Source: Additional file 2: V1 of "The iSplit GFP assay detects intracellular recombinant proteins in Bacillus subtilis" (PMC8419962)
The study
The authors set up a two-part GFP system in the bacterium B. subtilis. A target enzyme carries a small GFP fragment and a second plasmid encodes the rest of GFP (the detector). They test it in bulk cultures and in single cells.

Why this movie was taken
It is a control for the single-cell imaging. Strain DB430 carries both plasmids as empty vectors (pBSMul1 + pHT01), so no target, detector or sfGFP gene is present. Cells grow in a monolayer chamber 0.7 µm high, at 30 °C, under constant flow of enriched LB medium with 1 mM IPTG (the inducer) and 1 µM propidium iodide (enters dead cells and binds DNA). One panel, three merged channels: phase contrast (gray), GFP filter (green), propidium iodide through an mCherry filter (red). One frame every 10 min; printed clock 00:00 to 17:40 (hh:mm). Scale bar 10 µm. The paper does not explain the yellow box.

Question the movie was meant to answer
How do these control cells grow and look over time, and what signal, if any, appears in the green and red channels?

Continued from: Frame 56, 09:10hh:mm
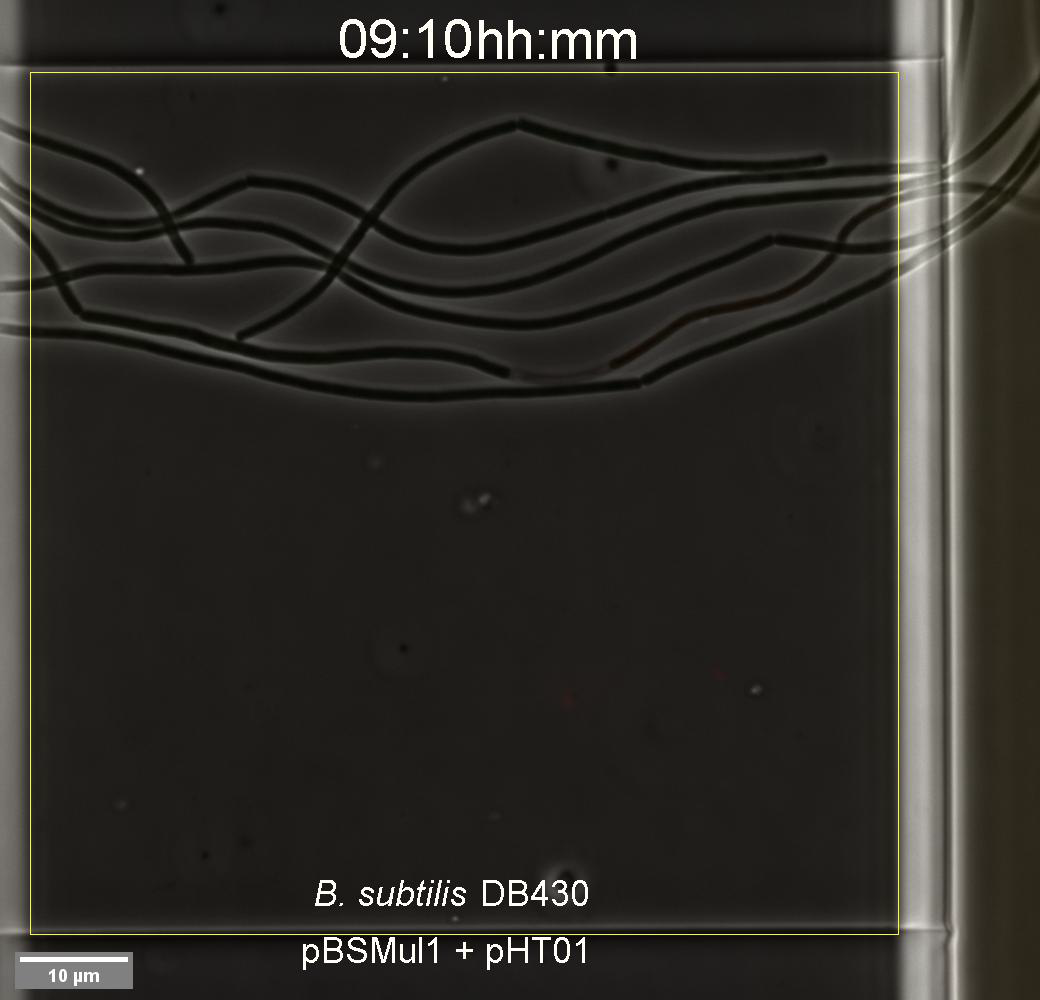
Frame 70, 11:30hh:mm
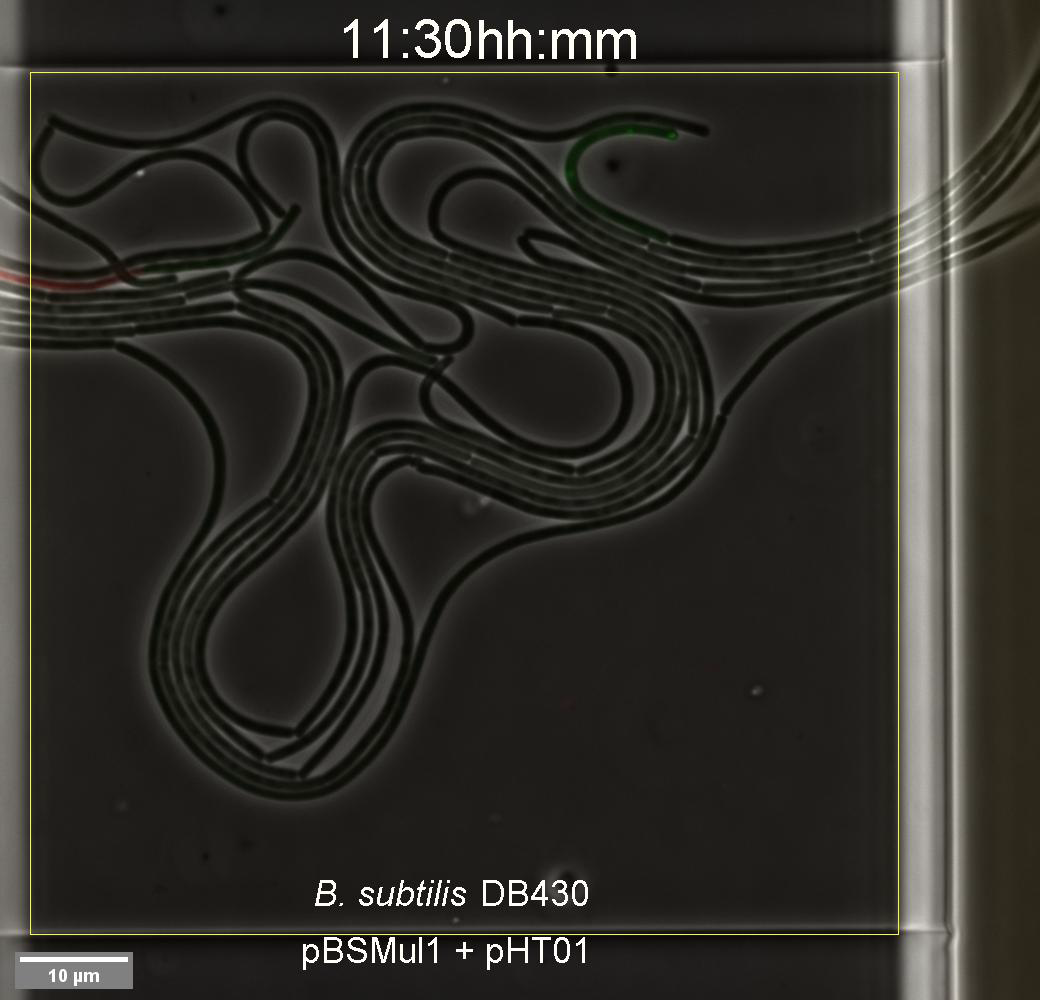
The survivors rebuild a colony as growth buckles their bundled chains into deepening loops. After 09:30 the lower bend advances steadily, about 37 µm by 11:30, which fits continuous elongation rather than the abrupt flow clearances. Neighbouring strands bend together, while bright gaps and blunt ends inside the bundles probably mark separated junctions. Several filaments still cross, so the single layer is not fully restored.

One living chain pushes its pale ghost and faintly stained end about 20 µm toward the supply channel by 10:00, so dead cells can be exported by growth. Another propidium iodide-positive stretch appears at the opposite margin by 10:40; whether it died here or slid in is unclear.

A sharply bounded segment becomes the clearest GFP-channel signal so far, without propidium iodide. It lengthens from about 11 to 23 µm between 10:00 and 11:30, slower than the earlier 50-minute doubling, and separates from its neighbour at a corner. Stress-related autofluorescence, perhaps from flavins, is plausible; without a GFP gene, this is not reporter expression.

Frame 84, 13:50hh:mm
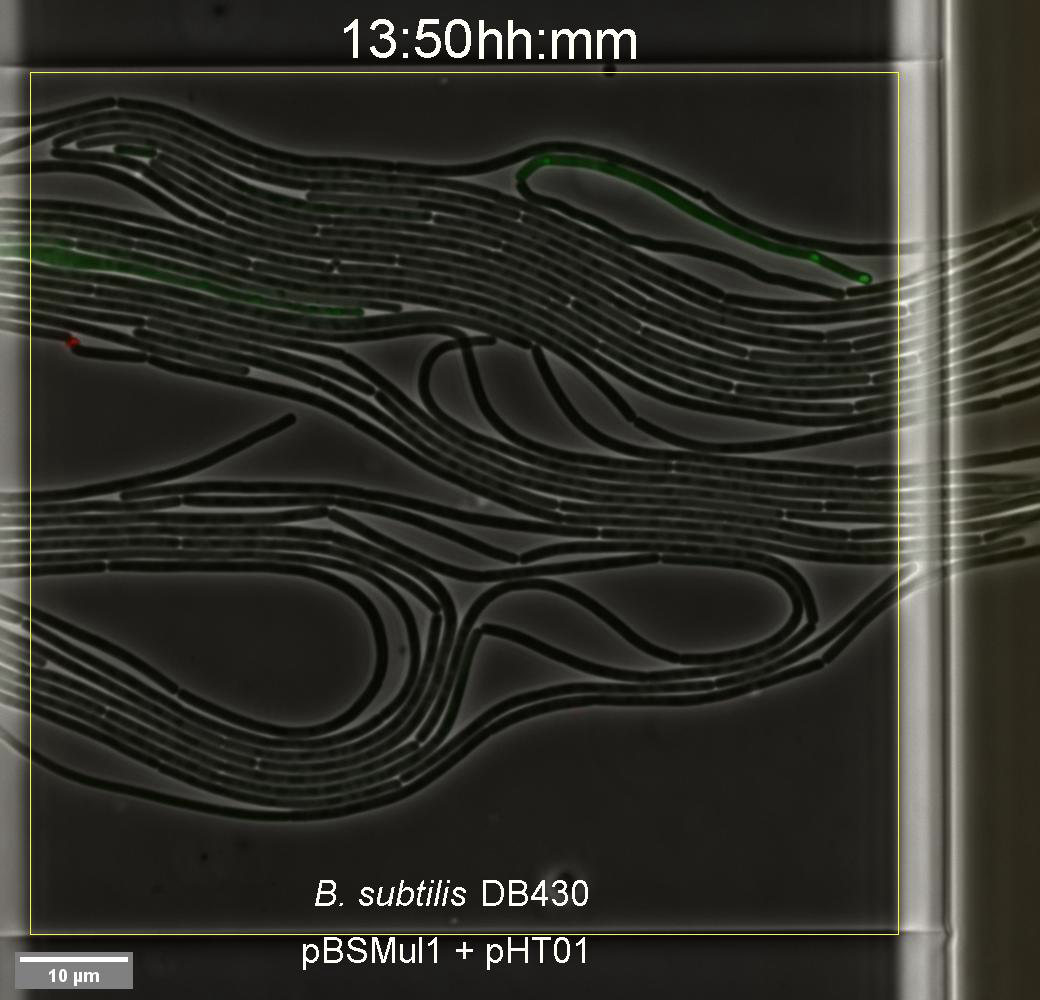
The living chains expand toward both supply channels, so the looped colony becomes nearly parallel bundles. The lower bend opens toward one margin by 12:20. The central loop bulges into the opposite channel and is gone by 13:30, leaving strands that run straight out, so flow probably helps alignment, this time without a washout. Many bright gaps within the bundles suggest separated junctions.

Between 12:20 and 12:30 a stretch about 13 µm long inside the central bundle turns pale and faintly propidium iodide-positive, while diffuse stain fills the nearby loop. The cell has probably burst, releasing nucleic acid that fades by 12:50 as living neighbours close in on the ghost.

The older propidium iodide-positive stretch leaves view by about 13:00 as its faint GFP-channel neighbour advances. A new compact spot, about 1 µm across, appears by 12:40 on a chain tip and travels about 27 µm with it. The chain stays unstained, so a tiny dead remnant or attached DNA is likely.

The brighter part of the upper GFP-channel segment grows from about 18 to 33 µm between 12:40 and 13:50, slower than a 50-minute doubling. Its foci show where: the terminal stretch of about 5 µm hardly grows, while the part between the inner foci lengthens from about 14 to 27 µm. The signal beside the exported dead cell broadens across neighbours by 13:30, perhaps from out-of-focus or leaked autofluorescence.

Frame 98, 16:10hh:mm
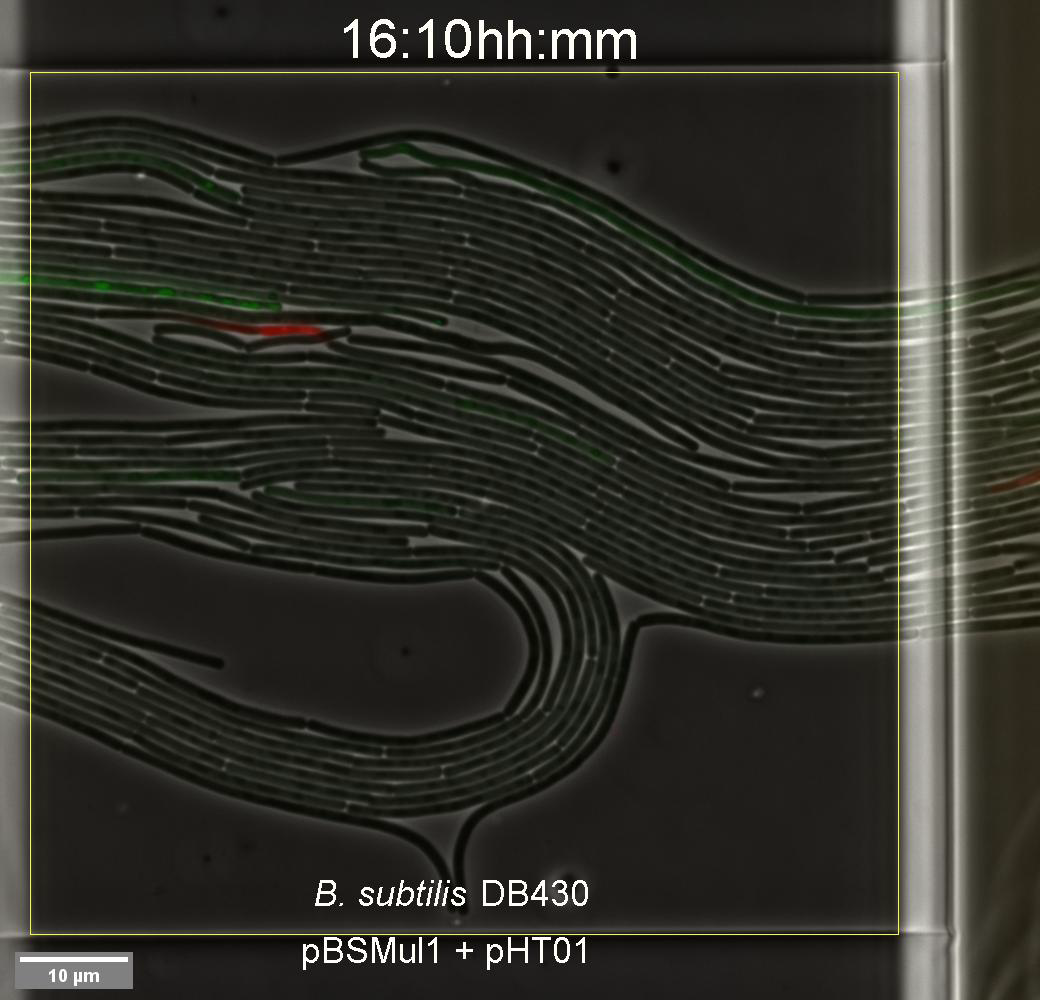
Slower growth and export now nearly balance. The bundles' area rises by only about a tenth: they close the central gaps while the right-hand loop slides into the supply channel by 15:00. Along their length the bundles stretch by roughly 5–8% per ten minutes, a doubling time of about 90–150 minutes against 50 in the founders, so part of the balance comes from cells growing more slowly. Crowding, poorer supply or stress could each explain this. The lower bend's outer chain still buckles at a sharp corner by 15:20, which advances about 8 µm.

The upper GFP-channel segment lengthens from about 33 to 57 µm by 15:20, roughly a two-hour doubling, and dims, as if growth dilutes autofluorescent material. Its two foci stay about 5 µm apart, so that terminal stretch probably does not grow. Faint signal appears in further chains.

Between 15:50 and 16:00 the outer 12 µm or so of the central autofluorescent chain disappears and leaves a pale gap, so a terminal cell probably lysed, though a slipped-out fragment cannot be excluded. By 16:10 propidium iodide newly marks about 6 µm, with a fainter tail, in a separate chain close by.

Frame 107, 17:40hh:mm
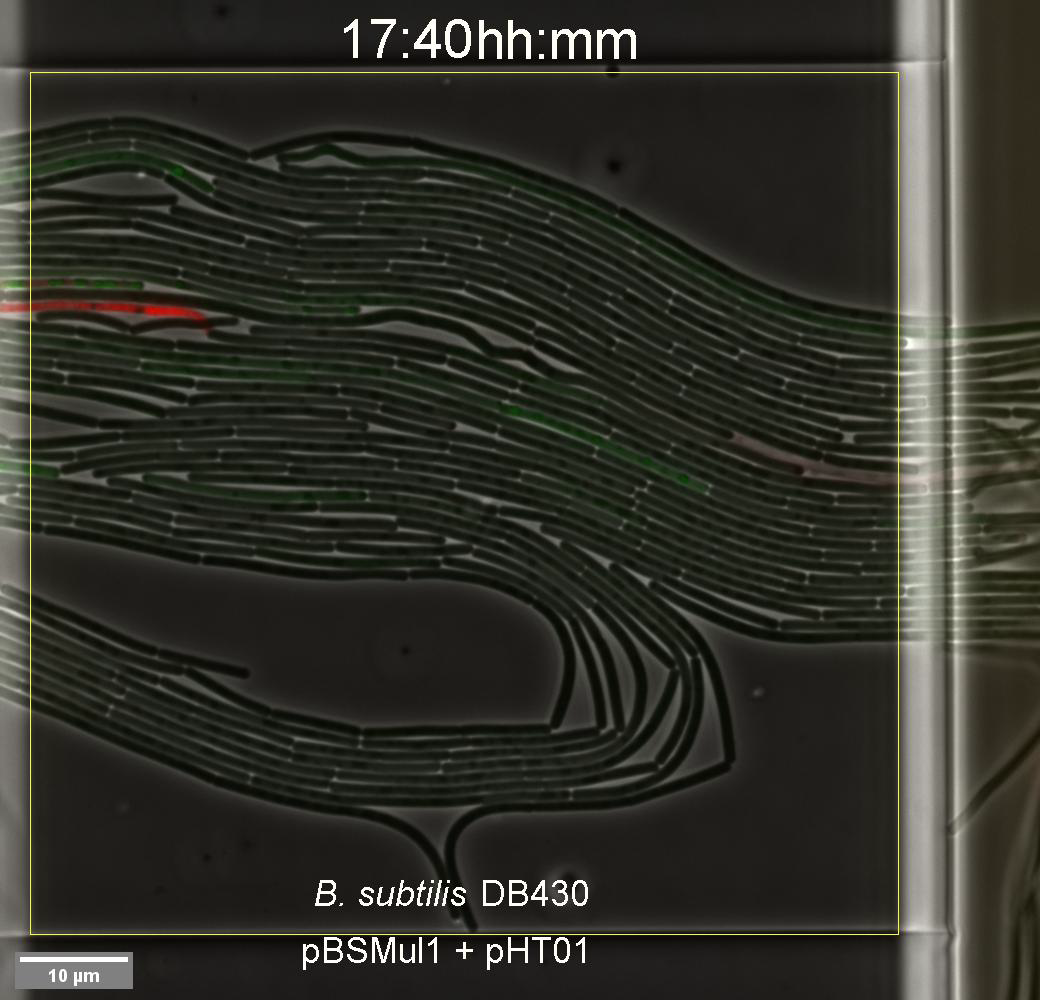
Growth almost stops in the last 50 minutes. The bundles stretch by about 5–8% per ten minutes until 16:40, but only about 1.5% from 16:50 on, equivalent to a doubling time near eight hours, and outward sliding slows with it. The cause is not visible; a local loss of supply is one possibility.

Death spreads along one chain as this happens. The propidium iodide-positive tip stays about 6 µm long, but its faint tail brightens by 17:00 into a row of stained segments at least 20 µm long. The dark gaps between them are probably septa, suggesting successive failure of linked cells. The dead tip slides about 10 µm toward the supply channel, mostly before 17:00. Its autofluorescent neighbour keeps dimming and shows faint propidium iodide, consistent with leakage. Between 16:40 and 16:50 another stretch, 18 µm or longer, turns pale with only dim propidium iodide, probably lysis with loss of contents and DNA.

Growth drives the lower bend about 10 µm outward; its strands fan apart, folding at sharp, probably septal corners.

A central GFP-channel segment brightens and lengthens from about 15 to 20 µm, and faint signal spreads through the bundles, from roughly a tenth of the cell area at 16:10 to over a third at 17:40, while open chamber stays unchanged. Slower dilution or stress-related flavins could raise autofluorescence, as in stressed bacteria elsewhere [PMC6092379]; a change in illumination is not excluded. Without a GFP gene, this is a background that single-cell assays must allow for.

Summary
*B. subtilis* DB430 grows as chains: cells elongate and divide, but daughters stay joined until the septal wall is cut, probably by autolysins. From 00:00 to about 03:00 the chains double in length roughly every 50 minutes. Because growth adds up along a chain, they slide, buckle and fold into sharp, probably septal corners, and several of these later open (first at 01:10–01:20). Freed ends then slide past each other, and the colony spills into the supply channels by 04:50. Most cells disappear abruptly by 05:50 and again by 09:10, probably dragged out by flow. Survivors rebuild the colony each time. After 13:50 the bundles stretch more slowly, doubling in about 90–150 minutes, and outward sliding largely balances growth; from 16:50 elongation nearly stops. Isolated cells or short runs lose membrane integrity from 01:50 onward, marked by propidium iodide, while relatives keep growing. Some become pale ghosts, and probable bursts at 06:10, 08:50 and 12:30 release stained material between the chains. Faint GFP-channel signal appears in some segments from 02:50, is lost with each washout, and spreads through the packed bundles by 17:40, although the strain has no GFP gene.

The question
The movie answers this clearly in qualitative terms. Control cells grow vigorously as long, phase-dark chains (00:00–05:40), recover after both clearances (05:50, 09:10) and occupy much of the chamber by 17:40, by which time growth has nearly stopped. For most of the movie most cells show little or no GFP-channel signal, and a minority is faintly positive, as at 03:50 and 05:40; in the last hour a faint tint extends to over a third of the cell area. Without GFP fragments, this is best read as autofluorescence or background. In the paper's companion sfGFP movie the cells are uniformly bright from the first frame, many times above the signal here, although the display settings of the two movies may differ. Propidium iodide marks a small minority of dead or leaky cells, seen at 03:50, 05:40 and 17:40. The answer is partial for numbers: the display is merged and unscaled, there is one chamber, and washouts remove cells, so background intensity and death rate cannot be measured.

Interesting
1. Autofluorescence stops sharply at segment ends, and one segment dims as it lengthens (13:50–15:20). Cells may inherit and dilute a compound such as a flavin; in other work, stressed bacteria raise green autofluorescence, probably from flavins [PMC6092379]. Confidence is moderate for real cell-to-cell variation, low for its cause. Emission spectra and raw intensities, with and without plasmids, IPTG or propidium iodide, would test it.

2. Deaths sometimes adjoin (05:40, 06:30, 08:10, 17:40), and some cells stop growing before they stain. A shared earlier stress or damage passing through the septum could explain this. Confidence is moderate for the clustering, low for the mechanism. Lineage statistics against random death, with membrane-potential and septum dyes, would help; an illumination control would test phototoxicity.

3. Elongation falls about fivefold around 16:50, together with a lysis and a rise in faint GFP-channel signal. In the sfGFP movie, bundles at the same clock time still stretch by about 5–8% per ten minutes, so a local cause such as a blocked supply channel is more likely than culture age, if the chambers were run alike. Confidence is high for the slowdown, low for its cause and for its link to the signal, because the sfGFP signal also climbs late. Flow tracers, raw intensities and a medium switch would separate starvation, reduced dilution and lamp drift.

